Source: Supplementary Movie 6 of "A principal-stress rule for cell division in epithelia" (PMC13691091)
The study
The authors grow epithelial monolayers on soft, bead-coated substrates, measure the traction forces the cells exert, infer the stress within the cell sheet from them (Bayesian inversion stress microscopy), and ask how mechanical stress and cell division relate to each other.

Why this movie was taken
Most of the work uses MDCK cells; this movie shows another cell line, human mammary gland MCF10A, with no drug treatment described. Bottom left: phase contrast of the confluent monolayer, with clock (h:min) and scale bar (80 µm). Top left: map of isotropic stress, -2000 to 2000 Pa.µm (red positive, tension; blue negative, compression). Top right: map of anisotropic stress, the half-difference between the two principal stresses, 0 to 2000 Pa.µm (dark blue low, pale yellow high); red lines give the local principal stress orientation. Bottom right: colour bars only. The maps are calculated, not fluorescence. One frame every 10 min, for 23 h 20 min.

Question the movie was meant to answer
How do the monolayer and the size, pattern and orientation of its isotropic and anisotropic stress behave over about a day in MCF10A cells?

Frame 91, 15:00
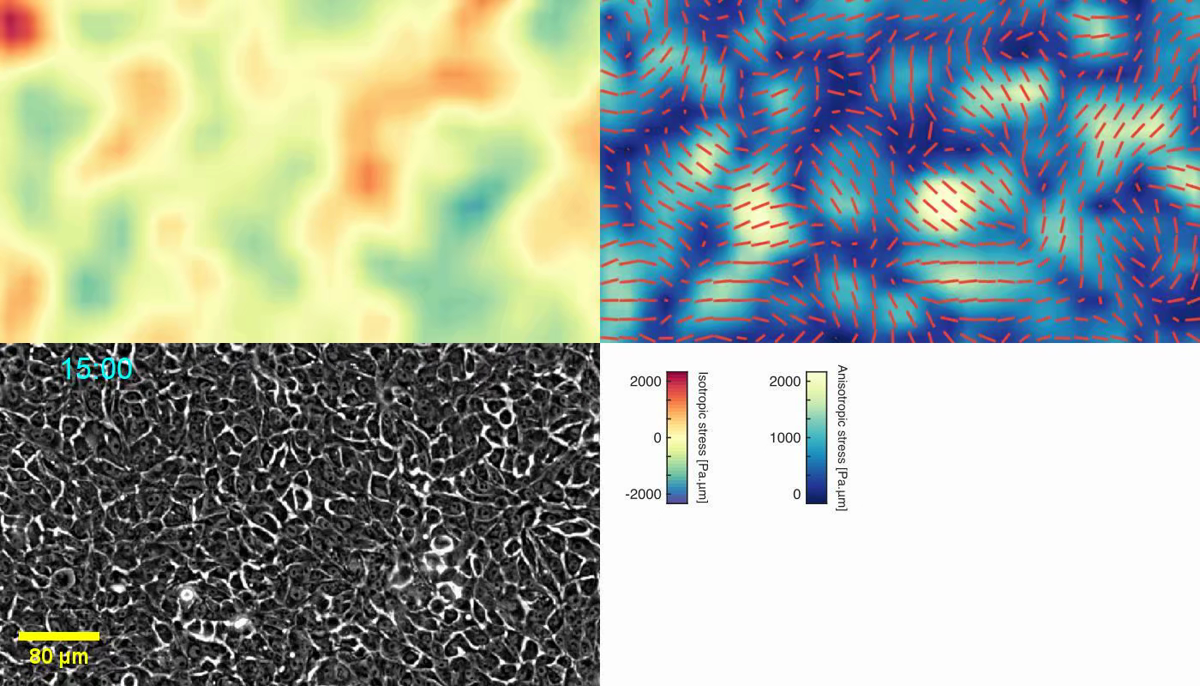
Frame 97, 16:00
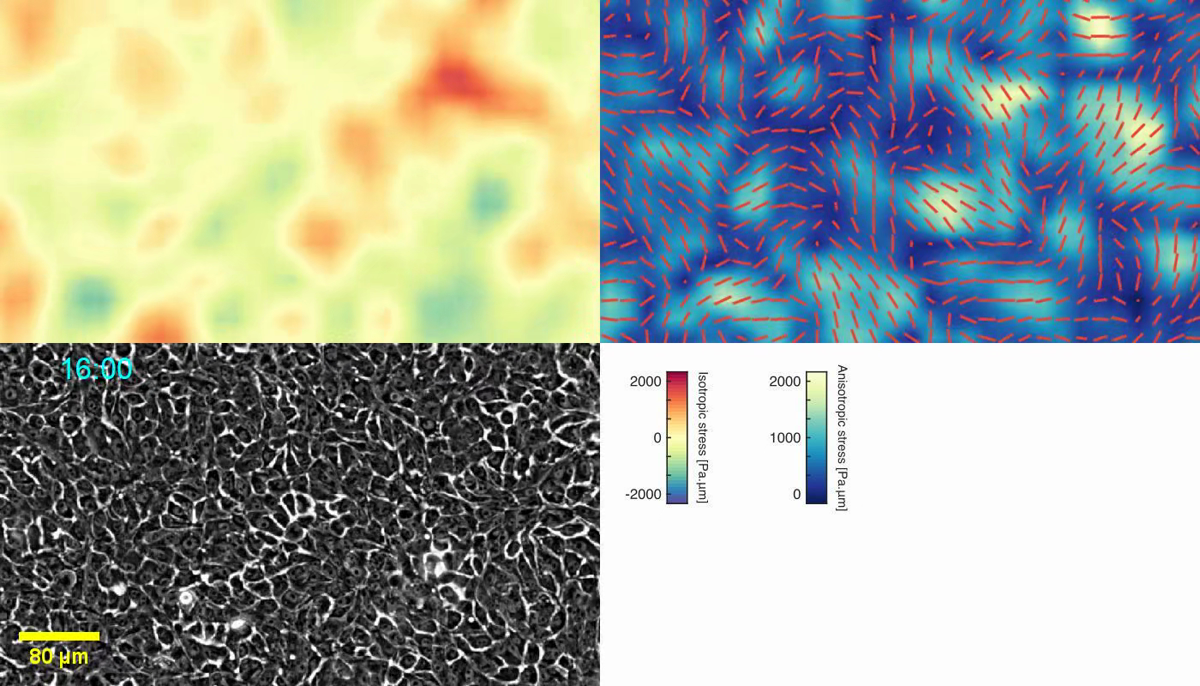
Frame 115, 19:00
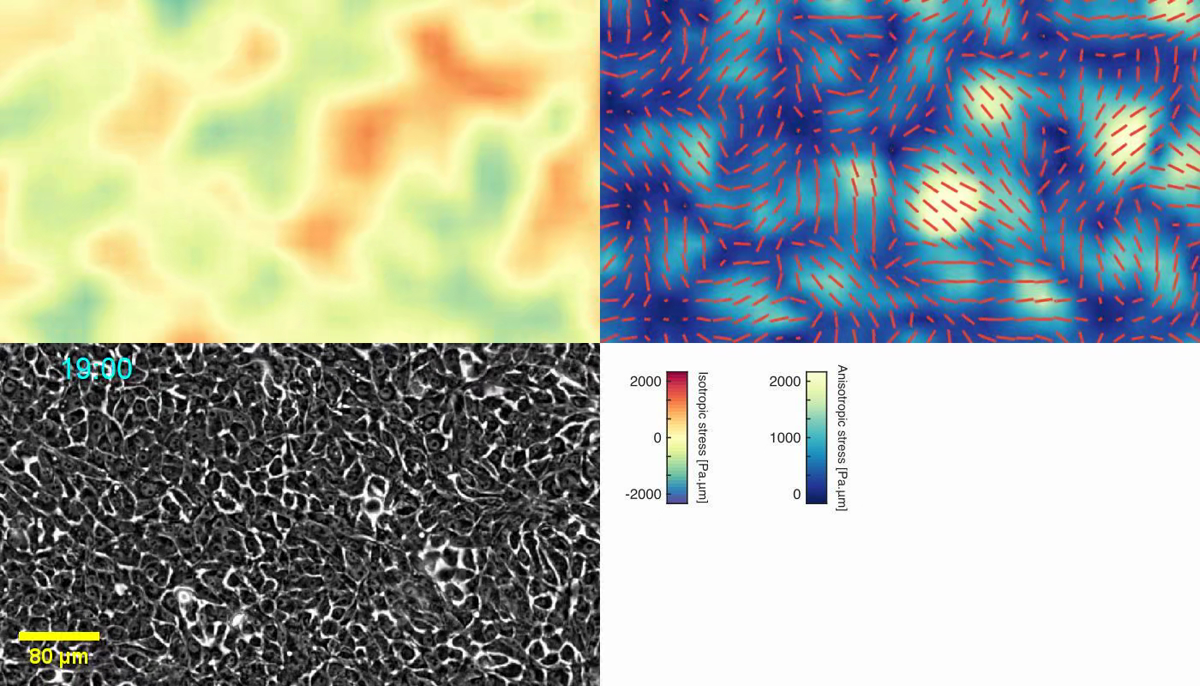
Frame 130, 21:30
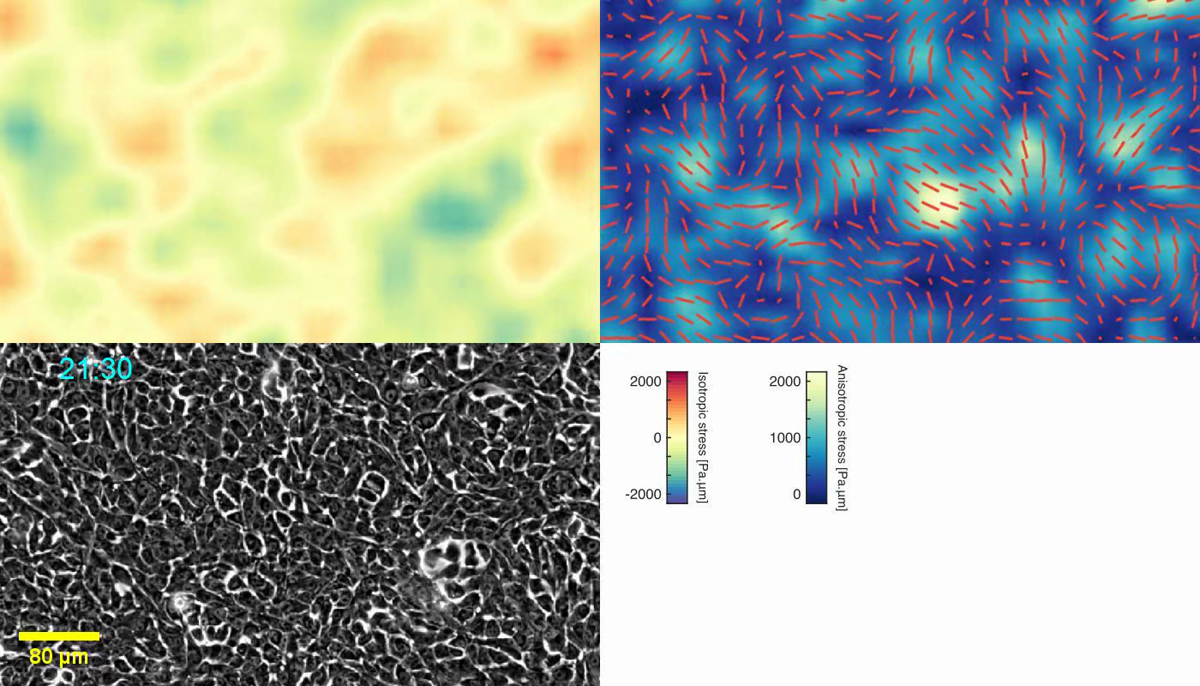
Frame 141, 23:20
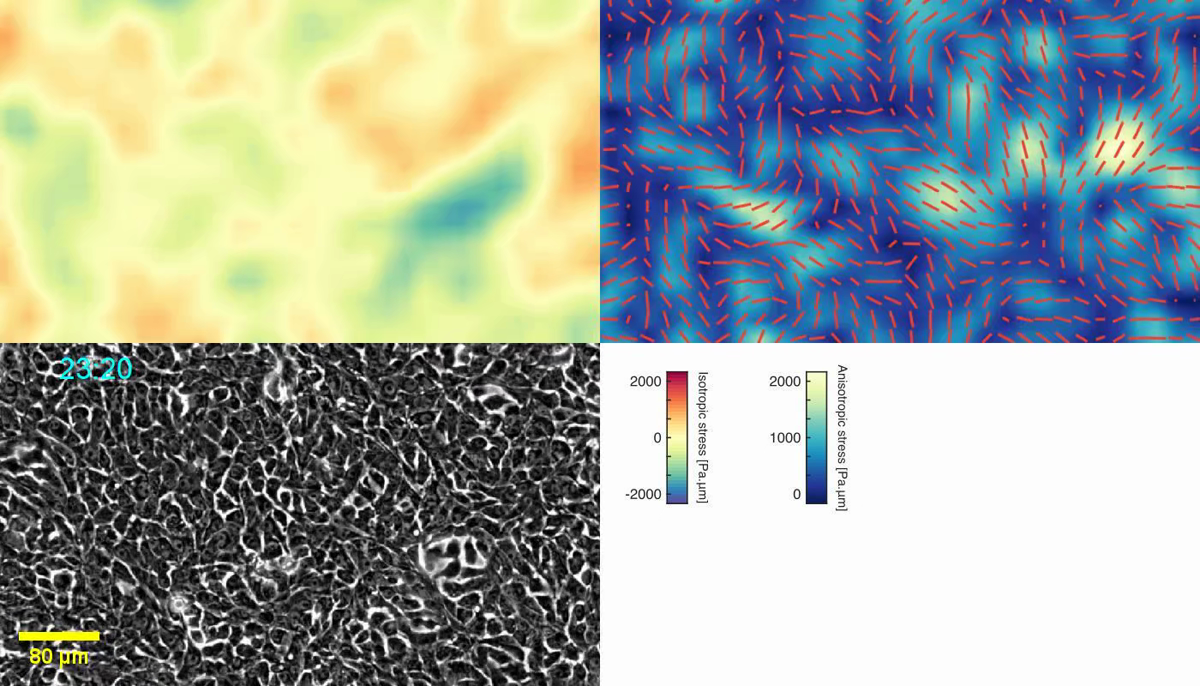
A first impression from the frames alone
Directional pulling forms a radial fan around a compressed group of cells. From about 14:40 the strip domain's axis slopes down toward the cluster and the right-hand domain's axis slopes the opposite way. From about 20:40 an upright domain develops between them, above the cluster. Together the axes converge roughly on the compressed, thick-outlined cells, most clearly at 22:40-23:20 when compression reaches about -1700 Pa.µm. Inference: this may be an aster-like (+1-like) arrangement in the stress field. Neighbours would pull toward or anchor against a squeezed core, as might occur around an incipient mound or a slowly extruding group. In other epithelia, nematic defects are linked to compression and cell loss, but a multicellular stress aster lasting hours is not explained by the background.

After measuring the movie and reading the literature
Stress lines fan around most squeezed spots
Late in this movie the computed pulling directions do fan out above a squeezed clump of cells, but 128 of 133 compressed spots in the movie show such a fan, and so do compressed spots in a cell-free simulation, so it is most likely a consequence of force balance in the stress map and not a special structure built by this clump.

What counts against the finding comes first. The fan is one-sided, its axis does not turn by +1 in a sustained way, and a similar fan stood at this site hours before the cell group was conspicuous.

What is really there: a compact group of thick-outlined MCF10A cells forms at lower right, loose by about 13 h and tightly bounded from about 19.5 h. Inferred compression there reaches about -1600 Pa.µm, and the axes of greatest tension above and beside it converge on it. Radial alignment rises from 0.31 to 0.52, while random points average zero. The upper half scores 0.63-0.83; the lower half is near zero or tangential.

Why it is ordinary: in this movie 128 of 133 compressed pocket tracks are surrounded by radial axes, against 6 of 124 tension tracks. Isotropic stress anticorrelates with radial alignment in all 141 frames. Once the group's own compression is allowed for, no excess is left in the last 17 frames, and over those frames the fan follows the depth of compression, r = 0.95. The drawn axes can largely be rebuilt from the isotropic map alone, 0.75 around the group at the end. N/TERT1 and MDCK movies show the same rule, 2 of 2 opened. Random tractions passed through a simplified force-balance inversion, with no cells, give it in 160 of 160 maps. This meets the reader's refutation condition. The two stress maps are therefore not independent evidence.

Measurements that pull the other way: the group's fan is among the strongest, with only 3 of 44 other deep pocket tracks reaching its mean and 1-6% of simulated pockets. Between 16 and 20.5 h it is 0.14 above expectation, within scatter (z 1.18). Shape is tangential beside the group while stress is radial, rare at random points, but the direct stress-shape test is unremarkable.

The source paper plots the related average for MDCK: compression on one side of +1/2 stress defects, tension on the other (Fig. S7a). Its MCF10A figures, S3 and S13, concern divisions and mean stress. A published model describes the same dipole at shape defects and ties it to extrusion. What remains new is only this MCF10A instance.

Untested: what causes the compression. One group is compressed and a second is only weakly so. Traction vectors, cell height and the authors' own inference code are not available, and the colour decoding was checked by overlay only.

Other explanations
1. Biological aster: neighbours pulling on or anchoring to a squeezed core, beyond what force balance gives: about 4%. For: hours-long, coincides with a compact group, among the strongest fans (3 of 44 other deep tracks match its mean). Against: half fan, winding 0 or +1/2, no excess over isotropic stress, fan at the site earlier, reproduced in direction by random tractions. Needs traction vectors or ablation; cannot be run here.
2. The compact group causes the compression (incipient mound or slow extrusion), with the fan following passively. This overlaps with the best explanation; about 25%. For: compaction, and compression at the centre deepens from -620 (frames 97-124) to -1430 (137-141). Against: another thick-outlined group is only at -207 to -374; the site was compressed earlier; 1 clear case of 2 groups; no height data.
3. Decoding, drift or display artefact: about 3%. Against: overlay check, sampled registration, coherence over hours. Colour decoding was not checked against raw data.
4. Chance overlap of independent stress domains: about 3%. Against: 128 of 133 tracks radial.

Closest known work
Nearest: PMC13691091 (source, opened). Same: inferred stress, compression/tension dipole at +1/2 stress defects. Differs: MDCK average, no single pocket or group, no statement found that isotropic stress predicts radial alignment.
PMC10112887 (opened): compressive head and tensile tail at +1/2 defects, linked to extrusion, citing Saw 2017 and Balasubramaniam 2021. Differs: cell-shape director, simulation.
PMC11059169 (opened): stress and shape axes misaligned in correlated MDCK domains. Differs: not around a compact group.
PMC13571816 (opened): review; compressive stress at +1 defect cores (Guillamat 2022). Differs: cell orientation, true integer charge. PMC7612693 not in the open collection.
PMC3585344 (opened): accuracy of stress inference; radial axes around compressed patches not discussed in passages read.
Left as new: only this MCF10A instance beside a thick-outlined group.

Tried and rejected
Sustained +1 winding (not found). Excess radial order beyond isotropic stress (none at frames 125-141; z 1.18 at 97-124). Group formation as the onset of the fan (fan and compression already present around frames 49-67). Second thick-outlined group as a repeat (weakly compressed). Stress-shape perpendicularity (direct test not different from random). The 'div-free' simulation arm found no pockets and its correlation (-0.72) is not interpreted. Not testable: traction vectors, cell height, the authors' BISM code.

